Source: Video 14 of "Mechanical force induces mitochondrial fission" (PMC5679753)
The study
The authors apply mechanical stimuli to mitochondria in cultured cells (motile intracellular bacteria, an atomic force microscope tip, or growth on grooved surfaces) and film how the mitochondria respond, including when the ER or actin is perturbed.

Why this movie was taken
It belongs to the ER-perturbation experiments, with bacteria as the stimulus. Human U2OS KERMIT cells stably express mtBFP (mitochondrial matrix, shown red) and Sec61β-GFP (ER, green). They also carry RFP-Lifeact (actin) and were infected with mCherry-labelled Shigella flexneri, which can move by actin-based motility; actin and bacteria share the blue colour. Cells were transfected with cyto-ATL2, the cytoplasmic domain of atlastin-2, a dominant negative that interferes with ER tubule fusion. Top: merge; middle: mitochondria alone; bottom: ER alone (the single channels appear inverted, signal dark on white). Blue and yellow arrowheads, where present, were added by the authors to mark sites of interest. The printed clock runs 00:00 to 02:10 (units not labelled, probably min:s). Scale bar 2 µm.

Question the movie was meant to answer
In a cell with perturbed ER, what, if anything, happens to mitochondria where motile bacteria meet them, and where is the ER relative to those sites?

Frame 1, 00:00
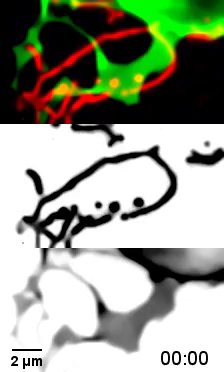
The ER of this cell lacks most of the usual tubular mesh, in line with cyto-ATL2 blocking the atlastin-driven fusion that makes three-way junctions; in U2OS cells this fragment leaves far fewer ER polygons (PMC5587084). Sec61β-GFP marks broad sheets joined by a few strands, with ER-free spaces several micrometres wide between them. The densest ER borders a paler rounded area, probably the nucleus.

The mitochondria keep a largely tubular form. mtBFP fills one long matrix tubule, more than half of which lies away from detectable ER. It meets ER at a thin strand, along part of its curved end near the perinuclear ER, and where its lower end lies over the central sheet. A branched cluster and a few small round mitochondria lie over or beside that sheet. Those spheres may be fragments of earlier divisions, but one frame cannot show that.

In unperturbed cells, ER tubules often wrap mitochondria and mark where they narrow, actin assists, and the dynamin-related GTPase Drp1 completes the cut. The experiment asks whether a Shigella cell, pushed by host actin polymerising at its pole, affects a mitochondrion it meets, and whether ER must be there. The long tubule is a useful test, although very fine or dim ER tubules could be missed. No bacterium or actin tail is evident here yet, so this is the state before any visible encounter.

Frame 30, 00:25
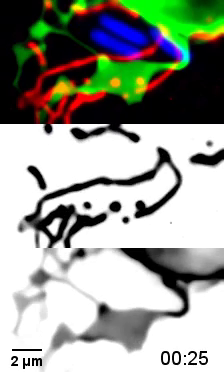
Motile Shigella have now reached the long mitochondrion and are deforming it without cutting it. Three rods enter the ER-free space; by 00:15 the leading one pushes the tubule inward beside its branch, and by 00:20 has bent it sharply. The bacterium then slips past, probably above or below, and the tubule partly springs back by 00:25, as a flexible, tethered tube would. The other two now press on its middle. The leader covers about 0.3 µm/s between 00:15 and 00:25 if the clock is min:s, plausible for actin-driven Shigella, although no distinct tail is resolved.

mtBFP is thinner on both sides of the branch, so the matrix there is probably stretched or squeezed, but still continuous.

The ER yields too: the leader squashes the broad bridge to the perinuclear ER into a narrow strand around its front. That brings ER against one thinned arm, and the displaced tubule now runs near the sheet's edge, so these contacts are less clearly ER-free than the starting layout suggested.

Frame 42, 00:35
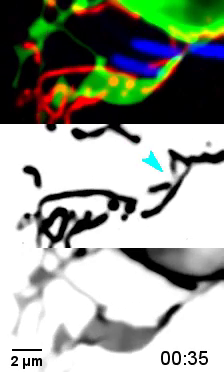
The long mitochondrion is now strained to the point of breaking where the two trailing Shigella push on it. At 00:30 the rods have bent its upper arm into a sharp V, still continuous at the bend. By 00:35 matrix is interrupted at the bend and reduced to a faint trace near the branch (arrowhead). Between them lies a piece about 1.5 µm long that has swung from steep to nearly level. One bacterium advances through each weak point. The piece has therefore lost its matrix link to the left half of the tubule. Near the branch a severe constriction is the safer reading, because faint mtBFP still runs down from the stub, close beside the other arm.

The arrowhead site has thinned in space without resolvable ER, whereas the bend lay against the edge of the ER sheet. ER wrapping therefore seems unnecessary for the first narrowing, but is not excluded at the bend. Force could tear the tubule, or narrow it enough for Drp1 to assemble; Drp1 is not labelled here.

The leader has passed the ER bridge, leaving it drawn into a very thin strand, and has swept the other arm sideways. That arm, also stretched, stays continuous, and from 00:30 its curve meets a neighbouring mitochondrion at the perinuclear ER that was separate before. mtBFP now spans the join, so the bacterium has brought two mitochondria into contact, or perhaps fusion.

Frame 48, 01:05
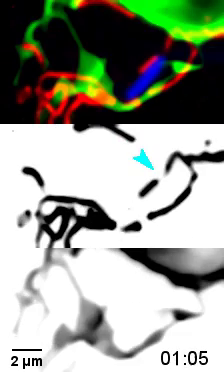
This view is out of sequence: the clock jumps from 00:35 to 01:05 and the 00:40 view is missing, so the steps between are not shown. By 01:05 the mitochondrion is interrupted at the bend but only severely constricted at the marked site. The short piece is still a distinct rod with no detectable matrix link to the left half. Faint mtBFP, about a tenth of the rod's level, still runs between it and the tapered stub on the branch. A thin matrix thread would explain that, although blur from two close ends could add to it. No resolvable ER lies at this neck. The rod has turned to lie along the flank of the one Shigella still in view.

The other arm remains continuous and now bows outward, probably by elastic recoil; which bacterium's passage released it cannot be told across this gap.

The ER sheet has been reshaped: its broad middle is now a narrow band curving around the bacterium's far pole, with wider ER on the side away from it. Mitochondria there have crowded together. A short piece lies against the band near that pole, joined to the crowd by no more than a dim strand; its origin is unclear here.

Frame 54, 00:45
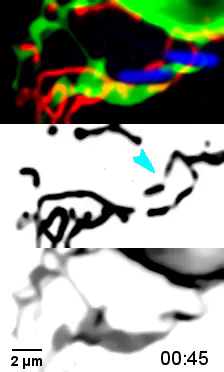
This frame's clock reads 00:45, so it falls between the 00:35 and 01:05 views and shows the two trailing Shigella straddling the strained mitochondrion. One now crosses the neck of the branch, having come past the marked site. The other lies along the ER sheet, with the short mitochondrial piece between them. The piece has no matrix link to the left half, but faint mtBFP, about a tenth of its level, still spans the neck to the tapered stub, with no resolvable ER there. The marked site is therefore a tight constriction rather than a clear cut.

The uncut arm is thin and beaded where the first bacterium crosses it, but thick and smooth by 01:05. It therefore recovers from squeezing that did not cut it, and this trailing bacterium is the likely cause of both the squeeze and the later recoil.

The left half's end has drawn back onto the clustered mitochondria and the round ones beside it, and together they form a forked, continuous tip. The short piece seen at 01:05 probably comes from this tip, although mtBFP cannot say whether from the left half or a round mitochondrion. By 01:05 a bacterial pole has swung into that spot, bending the sheet into a band. That possible second division lies on ER, so it cannot test ER independence.

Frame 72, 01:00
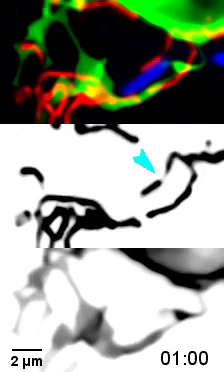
The two Shigella now act differently: one leaves the mitochondrion, while the other turns almost in place and reshapes the ER. The departing rod clears the branch at about 0.2 µm/s if the clock is min:s. The uncut arm, beaded while the rod crosses it, is thicker and more even by 00:55 and smooth at 01:00. Recovery as the load lifts supports the view that this trailing bacterium did the squeezing.

The remaining rod tilts by roughly 30°, and its lower pole presses into the ER sheet, drawing it into a narrow curved band, mostly by 00:55. The short mitochondrial piece turns with its flank, probably through passive contact. At the marked neck faint mtBFP still joins the piece to the tapered stub, at roughly 15-20% of the piece's level and slightly stronger than at 00:45, again without resolvable ER. The constriction has therefore neither recovered nor clearly parted. The piece's other end shows no matrix link to the left half.

The clustered mitochondria are pushed aside too. Their tip narrows behind its forked end at 00:50, then thickens again, still continuous at 01:00. Any division there must therefore come after 01:00, and a narrowed matrix need not lead to division.

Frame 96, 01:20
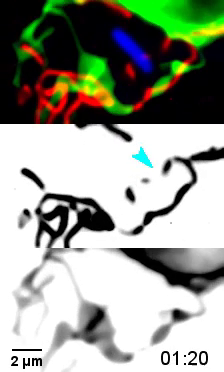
The remaining Shigella swings through roughly 100°, fastest after 01:10, and leaves the ER band, drawing out the short mitochondrial piece. The piece curves against the rod at 01:10. By 01:15 it is a short fragment and a faint dot on opposite flanks of the bacterium, with only a trace of matrix between them at 01:20. The bacterium has probably stretched or pinched the piece around itself; thinned or out-of-focus matrix would look the same, so this is not clear evidence of a second division. The neck from the original stub also fades to a few percent of the matrix level, close to the detection limit. The stub has shortened and no longer lines up with the piece. No resolvable ER lies at either neck.

The clustered mitochondria have almost lost their tip by 01:05, confirming where the short piece came from, though a faint matrix strand still extends toward the cluster, so that separation may be incomplete. Because ER lies there, ER involvement remains possible. The tip meets the uncut arm and looks continuous with it by 01:10, so it may have fused, but the narrow join at 01:20 could be mere contact.

The ER band thins under the bacterial pole to a barely detectable strand, perhaps breaking, and has not recovered.

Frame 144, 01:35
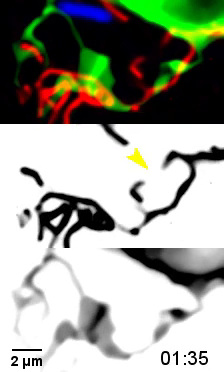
The long mitochondrion probably completes its division at the marked site only now, after the Shigella has moved off at 0.2-0.3 µm/s. At 01:25 and 01:30 a faint matrix thread again links the tapered stub to the small dot; by 01:35 it has fallen almost to background, the stub is blunter, and the authors' arrowhead changes. The thread's return suggests that the constricted neck had been stretched thin or moved out of focus while the bacterium pulled on it. The dot and short fragment now form one continuous hook, so the piece was probably thinned rather than cut between them, although rapid refusion is possible.

The final gap again lacks resolvable ER. Because the thread parts with no bacterium pressing on it, force probably constricted the tubule and fission machinery such as Drp1 finished the cut, though delayed rupture remains possible and Drp1 is unlabelled.

A faint strand appears between the hook and the uncut arm, undetectable at 01:20 and stronger by 01:35. It joins the arm at the hook's other end, the one that had lost its link to the left half, so this is probably a new contact or fusion, or a thread too thin to see before. The ER strand is visible again by 01:30, suggesting stretching rather than lasting breakage.

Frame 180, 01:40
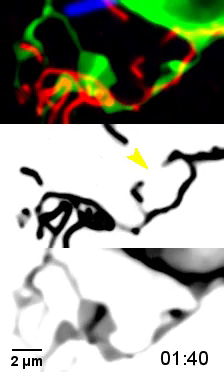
The division holds. No matrix thread reappears at the marked gap, where mtBFP is now at background, and the stub and hook keep separate ends with no bacterium pressing on them and no resolvable ER between them. Loss of the thread was therefore not a one-frame dip in mtBFP. The stub has swung slightly away from the hook, as a free end can, though an outer-membrane link still cannot be ruled out.

The hook remains linked to the uncut arm by a faint strand, and the tip's strand to the clustered mitochondria is somewhat stronger. Thin matrix necks can thus outlast the nearby bacterium without parting at once.

The Shigella has pivoted by roughly 25°, and one pole now overlaps another mitochondrion without visibly bending or thinning it; it may lie above or below.

The ER keeps remodelling: the strand to the central sheet is still very faint, so its recovery is slight at best, while ER alongside the uncut arm has spread into a longer band, yet that arm stays intact. ER contact alone is not cutting it here.

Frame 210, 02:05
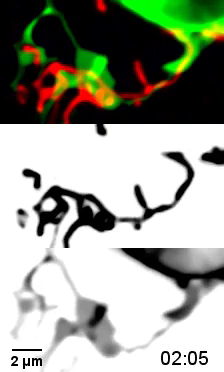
The mitochondria now sort their injuries: thin necks refill, while the marked cut stays open. The hook straightens into a rod, and its faint strand to the uncut arm thickens until, by 02:05, the rod is a side branch. The neck to the clustered mitochondria also fills, though only partly, so cluster and arm appear to share one matrix, which supports the fusion suggested earlier. Relaxation after the Shigella left, with matrix flowing in, probably explains both; at the rod's base, which had no detectable link to the arm at 01:20, new fusion is as likely as refilling.

At the marked site the stub swings further from the rod, leaving about 2.7 µm between them, as expected of separate ends.

A different separation occurs with no bacterium nearby. The join beyond the branch, first made at 00:30 when the leading Shigella pushed the arm against its neighbour, is thin at 02:00. By 02:05 it is gone, leaving a gap of about half a micrometre. These mitochondria were separate at the start, so this could be a contact ending or a fusion being undone by fission. The join lay on dense perinuclear ER throughout, while ER spreads mainly along the arm's curve beside it. ER-associated fission therefore remains possible despite cyto-ATL2, though neither the ER's role nor Drp1's is tested here.

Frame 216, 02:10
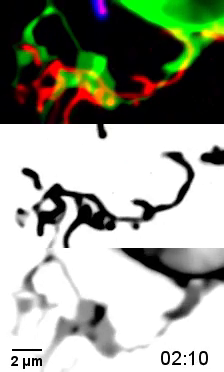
The marked cut is still open at 02:10, the last time on the printed clock. The former freed piece has bent over at its attachment to the uncut arm, and its tip has moved about 1 µm away from the stub. Their separation has grown from just under 3 to almost 4 µm. No bacterium touches either part, so cytoskeletal pulling or elastic relaxation probably bends the piece. Its base is now broad and continuous with the arm, supporting shared matrix. The thin neck to the cluster also persists, with a small round mitochondrion beside it that may still be attached.

The later gap near the perinuclear ER also stays open, while the ER barely changes.

A bacterium or actin signal, probably a Shigella, now overlies the separate mitochondrion across the ER-free space. Its matrix is slimmer behind a rounded end but uncut, so contact need not mean division.

Overall, the marked division supports force-associated fission without resolvable ER, though very fine ER and Drp1's role remain untested here.

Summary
Cyto-ATL2 has left this cell's ER as sheets and a few strands, so the long mitochondrion begins with more than half its length in ER-free space (00:00). Motile Shigella, moving at about 0.3 µm/s, push it inward from about 00:15 and bend its upper arm into a V by 00:30. At 00:35 its matrix is severely thinned near the branch and interrupted at the bend, and the left half later lies drawn back against the clustered mitochondria. One bacterium leaves at about 01:00. The other turns, squeezing the ER sheet into a band, then moves away after 01:20. A faint thread spans the marked site from 00:45 to 01:05, fades almost to background while the bacterium swings past, and is visible again at 01:25–01:30. By 01:35 it is all but gone, and the ends lie almost 4 µm apart by 02:10. (The movie has no 00:40 view; the 01:05 view sits in its place.)

Other strained necks refill. The piece becomes a side branch of the lower arm, and that arm joins the cluster. Force thus probably narrows the tubules, while fission machinery, elastic recoil and fusion may decide whether each neck parts or recovers.

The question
Partly. Where Shigella push this mitochondrion, it bends and constricts (00:25–00:35), and one marked constriction ends in lasting division (thread at 01:30, all but gone at 01:35, still open at 01:40 and 02:10). No resolvable ER lies at that site, so an ER wrap seems unnecessary there. The bend lay against the sheet's edge, so ER involvement there remains possible. Not every encounter divides: the lower arm beads under a bacterium at 00:45 but is smooth at 01:00. One cell, without an unperturbed control, cannot prove causation. Very fine ER could be missed, matrix mtBFP cannot report outer-membrane scission, and Drp1 is unlabelled.

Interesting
1. The marked neck parts about a minute after first narrowing, once no bacterium presses on it, whereas other necks recover. Force may create a constriction whose fate depends on recruited fission factors; delayed rupture is the alternative. In the same study's Video 4, without ER perturbation, a DRP1 focus forms on a tubule thinned by Shigella after the bacterium has passed, and the tubule parts about 20 s later. Confidence is moderate. Imaging Drp1 with an outer-membrane marker in cyto-ATL2 cells, with and without Drp1 inhibition, would test this.

2. The network rewires. The lower arm's end and the cluster, separate at 00:00, look continuous by 02:10, and the piece that lost its left-hand link at 00:35 ends up joined to the lower arm. The join beyond the branch is also absent at first, forms at 00:30 as the leading bacterium pushes the arm against its neighbour, and is lost by 02:05, so it could be a transient fusion or contact. Bacteria may bring mitochondria together as well as cut them. Confidence is low to moderate; photoactivated matrix GFP, with and without mitofusins, would test for true fusion.

3. The ER band nearly disappears under a bacterial pole by 01:20. A strand is faintly visible at 01:30, flickers near the detection limit to 01:45, and is clearer by 02:00, while ER spreads along the arm near the branch by 02:05. Stretched membrane may refill without new junctions, but regrowth with fusion is not excluded. Confidence is low to moderate; photobleaching ER membrane and lumenal markers would test continuity.

